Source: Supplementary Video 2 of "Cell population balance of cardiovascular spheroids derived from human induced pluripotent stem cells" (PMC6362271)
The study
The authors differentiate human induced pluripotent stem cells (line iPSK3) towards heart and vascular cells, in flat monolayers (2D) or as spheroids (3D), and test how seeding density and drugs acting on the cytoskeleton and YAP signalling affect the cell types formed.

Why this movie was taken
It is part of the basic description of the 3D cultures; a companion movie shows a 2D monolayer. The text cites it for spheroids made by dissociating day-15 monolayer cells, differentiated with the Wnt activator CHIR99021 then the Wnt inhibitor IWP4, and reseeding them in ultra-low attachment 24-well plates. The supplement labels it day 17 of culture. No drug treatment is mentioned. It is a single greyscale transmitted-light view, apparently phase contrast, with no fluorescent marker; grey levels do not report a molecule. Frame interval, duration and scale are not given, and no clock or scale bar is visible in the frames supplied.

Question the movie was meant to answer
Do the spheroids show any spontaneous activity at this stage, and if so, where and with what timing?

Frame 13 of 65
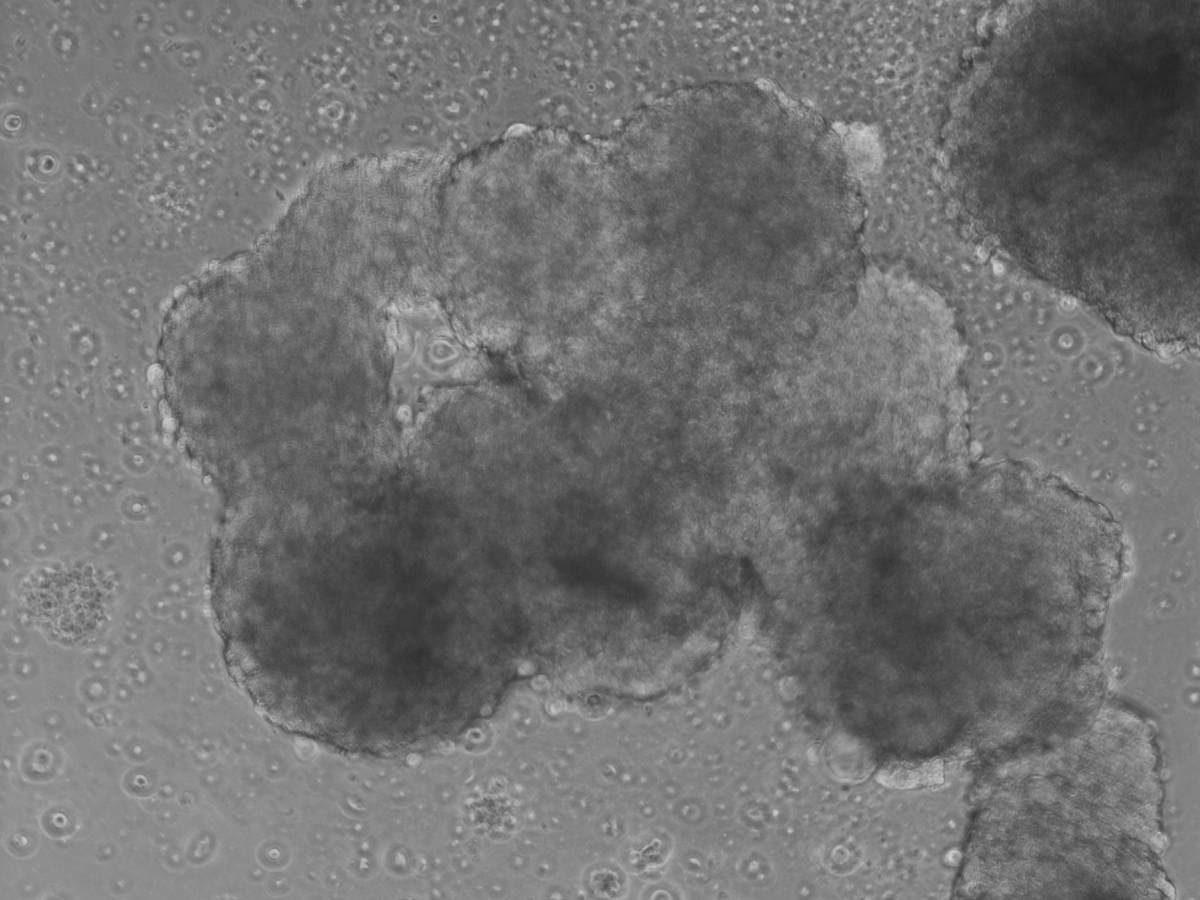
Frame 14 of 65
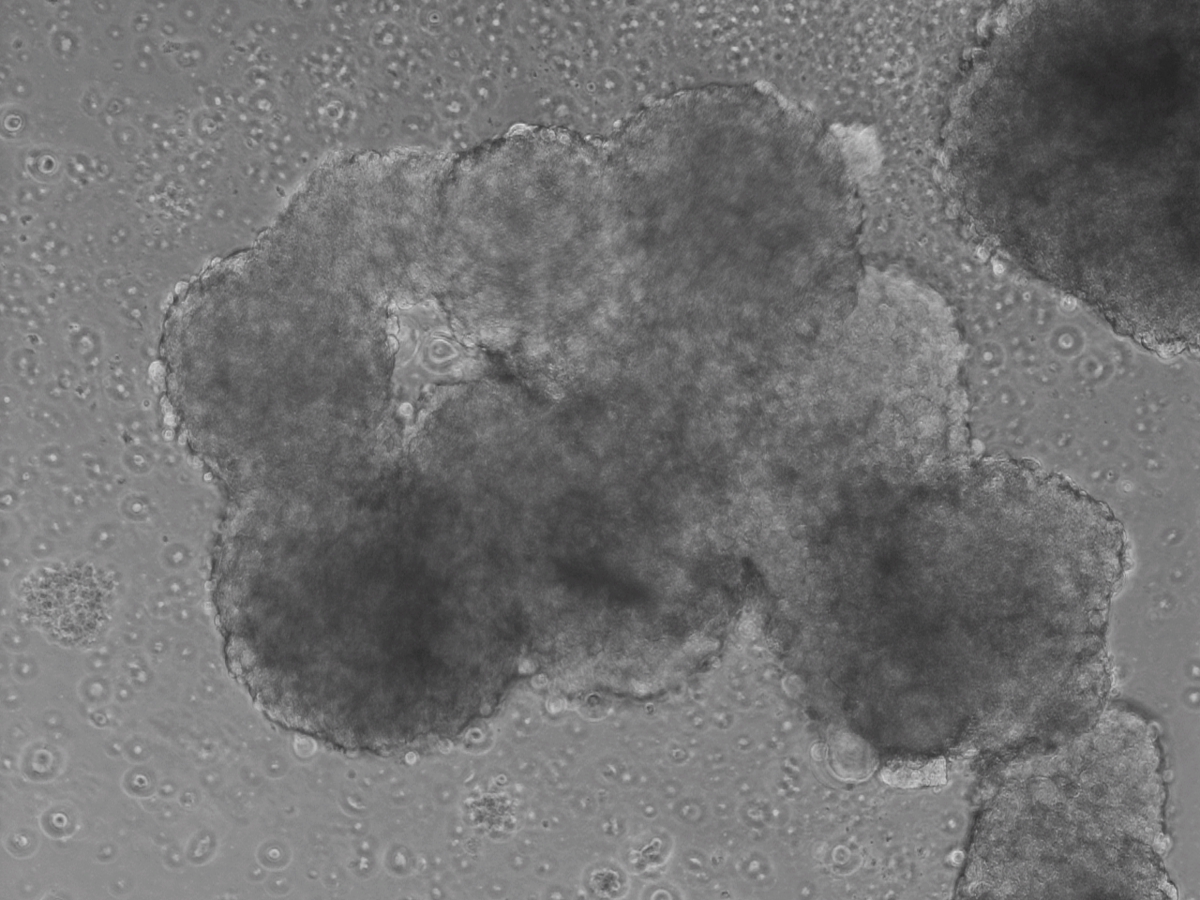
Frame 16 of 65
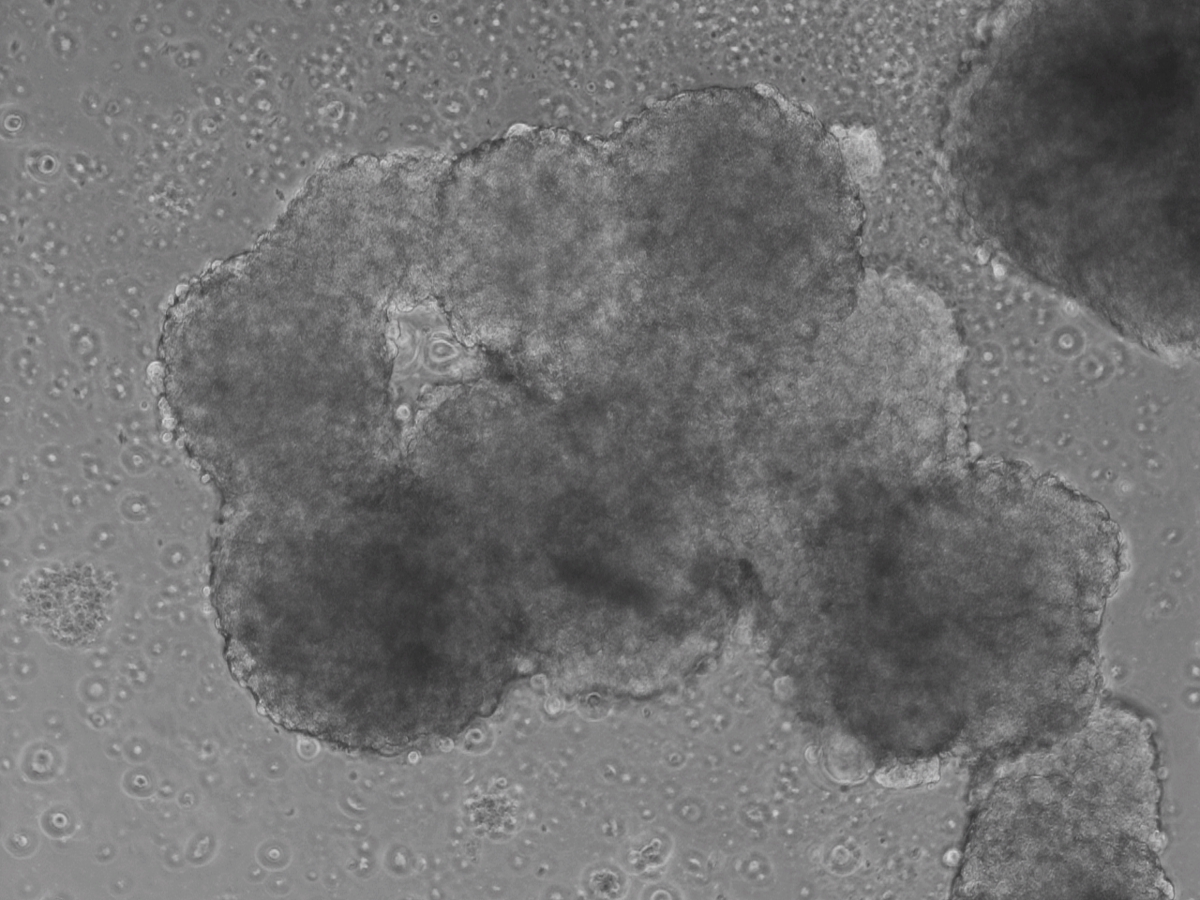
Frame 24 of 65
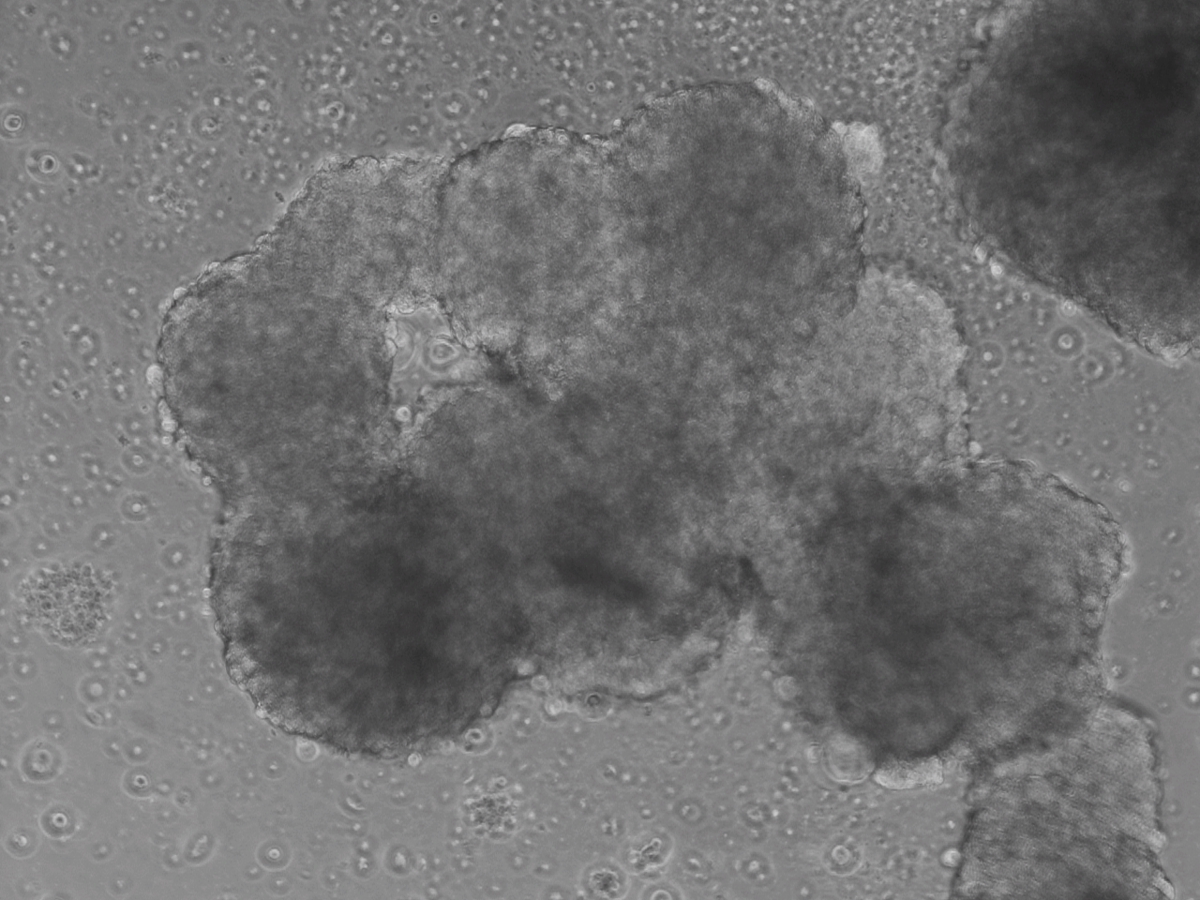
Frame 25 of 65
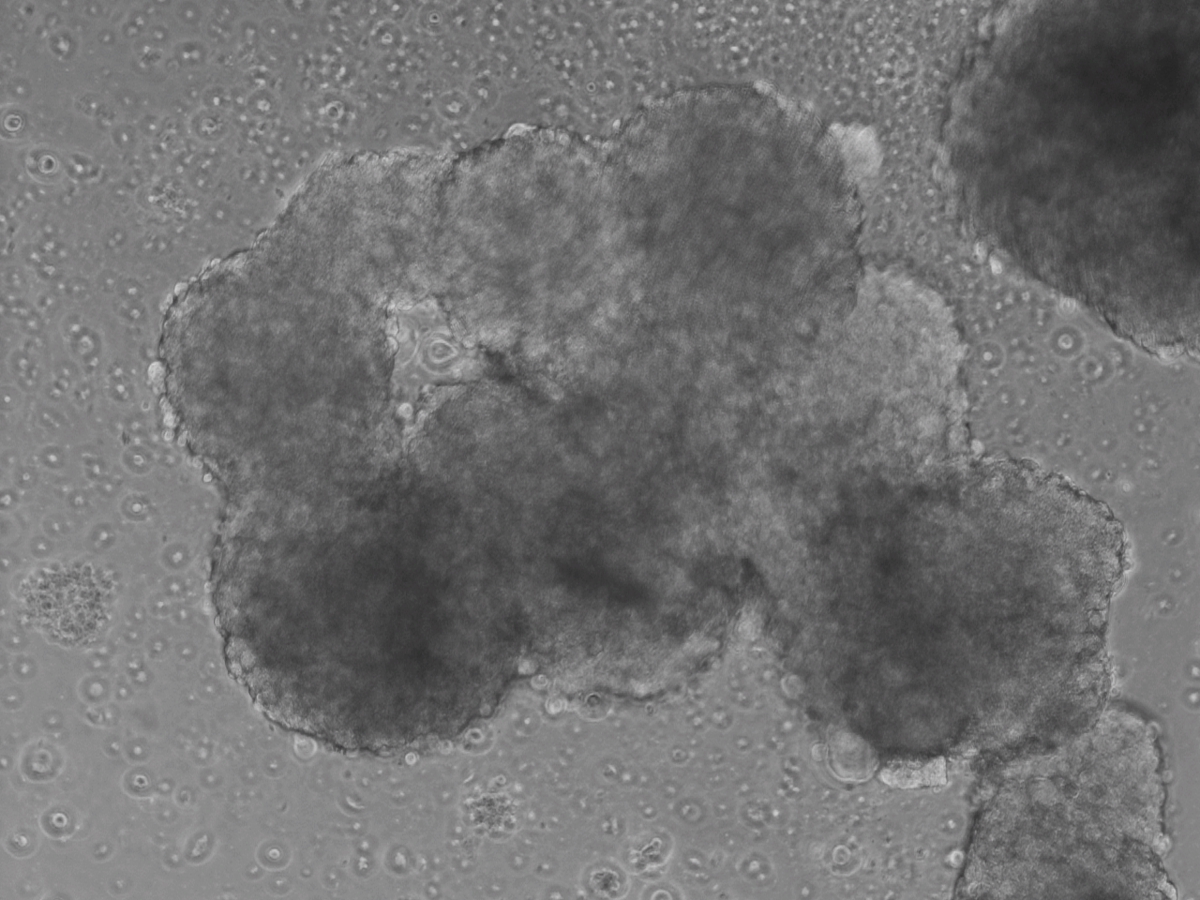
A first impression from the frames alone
A lobe in contact with beating tissue keeps its own slower rhythm, so contact has not produced capture. Frames: the abutting lobe swings alone, farthest near frames 8, 20, 32, 44 and 56. The larger lobe just across the border stays sharp and still at those times. In every cluster beat (onsets near 2, 13, 24, 35, 46, 58) the abutting lobe rides the opposite way with its partner. Its lead over the next shared beat shrinks as about 5, 4, 3, 2, 2 frames, so neither tissue triggers the other. Established knowledge: cardiomyocytes joined by working gap junctions normally follow the faster pacemaker. Inference: the junction transmits force but little or no excitation, because the contact is young, lacks connexin, or is filled by non-muscle cells. The tissues could also be merely touching and pushed. The two periods are only about 7% apart, which makes the lack of capture more notable because close rhythms should be easy to entrain. Part of this lobe is out of view, so a puller beyond the field is possible.

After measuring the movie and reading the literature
Touching heart spheroids beat to separate rhythms
In one film, a small piece of heart tissue is carried along by all six beats of the larger cluster it touches, but it also makes five swings of its own at a steady rhythm about 6% slower, so the contact carries force without bringing the two rhythms into step during the film.

First, what cannot be tested: no calcium or voltage record, no frame rate, no stain of this border, and part of the lobe is out of view. The film covers five solo swings at one junction.

A small lobe touches a larger cluster of beating cardiac spheroids. The cluster beats every 11.2 frames, and in 6 of 6 beats it carries the lobe right almost one-for-one (gain 0.98). Between these rides the lobe swings left alone, 5 of 5 times, every 11.9 frames. The partner's body stays within about 1 px, though its border is tugged by 2–3 px. The lag behind the cluster grows from 5.0 to 7.9 frames. A separate clock fits the solo times to 0.19 frame; a fixed delay misses by 1.16 frames. The reader's observation holds, with lead values somewhat low.

Does the lobe contract by itself? This is less certain. Rows beside the junction narrow in 5 of 5 solo swings, by 6.3–7.1 px at y=760 and 2.8–3.6 px at y=780. Against this, rows 800–860 widen slightly, the lobe rotates, and it loses focus. That also fits a passive swing that squashes the lobe against its partner. In favour of a source in the lobe, movement is largest at the upper right, falls towards the frame edge, and shows no downward pull. I put the second pacemaker in the lobe at about 65% and out of view at about 25%. Either way there is a second rhythm that the cluster has not captured.

A delay growing from beat to beat is not formally excluded, since there is one swing per cluster beat. But the increments do not shrink, the delay is about half a cycle or more, and published delays even across fibroblast spheroids are about 0.1 s. A separate spheroid in the field keeps a third rhythm of about 8.4 frames, so different rates are ordinary here.

The reason is untested. Adhesion is a fair inference. "No excitation crosses" is wider than the data; "no capture in this film" is right.

The source paper says only that most spheres beat. Figs. 2, 3, 4 and 7 contain no timing; the image of Fig. S3, on beat frequency, could not be shown. The kind of event is known: touching rat heart cells beat independently for about 90 min before locking, and fused spheroids couple within 7 h. Compressed spheroid pairs at similar rates lock mechanically, and this lobe does not. That contrast is what is left as new, and a recent contact could explain it.

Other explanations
1) A spheroid out of view moves the lobe (about 25%, raised from 12% after). For: the lower part of the lobe is cut off; lower rows do not narrow in 5/5; the lobe rotates and leaves focus, as a passive swing would; narrowing only beside the junction could be the lobe squashed against its partner. Against: displacement is largest at the top right and falls towards the lower frame edge; mean vertical motion is only about 0.2 px or less, so there is no clear downward pull. The second rhythm would still be uncaptured; it would just lie elsewhere.

2) The cluster excites the lobe with a long, growing delay, Wenckebach-like (about 5%). For: exactly one solo swing per cluster beat, delay lengthening, 5 of 5. Against: the increments do not shrink (0.66, 0.51, 0.88, 0.89) and the solo series has its own constant period. Delay across fibroblast spheroids was about 102 ms. At 18–36 beats/min (other spheres of the paper) these delays would be about 0.7–2.4 s; inference, since the frame rate is unknown.

3) The lobe triggers the cluster (about 1%). Against: its lead shrinks from 6.1 to 3.2 frames while the cluster stays regular.

4) Shake, focus drift or recoil (about 2%). For: the lobe does lose sharpness. Against: the background stays sharp (0.89–1.07 of rest) and nearly still; recoil would keep a fixed delay.

5) Weak coupling with slow drift before locking: not excluded, and compatible with the best explanation.

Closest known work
Nearest opened: PMC517946. Two isolated rat heart cells beat independently, touch, and synchronise after about 90 min. Same: independent rhythms persist for a time after contact. Differs: single rat cells, capture seen.

PMC8313529 (opened): cardiac spheroid pairs, one at 0.73 and 0.68 Hz, beat independently uncompressed and synchronise under compression through mechanical coupling alone. Same: neighbouring spheroids at near rates. Differs: they did not touch each other; mechanical coupling gave synchrony.

PMC5929561 (opened): fused cardiac spheroids form an electrical syncytium within 7 h; a fibroblast spheroid between them delays conduction by about 102 ms or blocks it in 9/35. Same: spheroid contacts, possible non-muscle block. Differs: coupling was the rule, tissues were paced.

PMC6296519 (opened): printed spheroid tube; passages read do not treat pairwise synchrony.

Not opened: Ypey, Clapham & DeHaan 1979, known only as a citation, by title the direct precedent for paired aggregates; PMC5797104, abstract only, theory of mechanical entrainment.

Left as new: one human iPSC spheroid contact in which full mechanical carrying and two uncaptured rhythms are seen together. That is a new instance, not a new kind of event.

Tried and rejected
The row-by-row width test was run to ask whether the lobe contracts as a whole: it does not; only the two rows nearest the junction narrow and lower rows widen or stay, so the earlier claim of lobe contraction was narrowed. The first tracking script failed on a library argument and was replaced. Edge tracking at y=860 jumped at frames 8 and 56 and was replaced by template matching. Onset timing was biased by recovery from the previous beat, so peaks were used. Interaction of phase and solo interval cannot be judged from five cycles. The monolayer movie was rejected as a control because of shake. Supplementary images could not be shown.

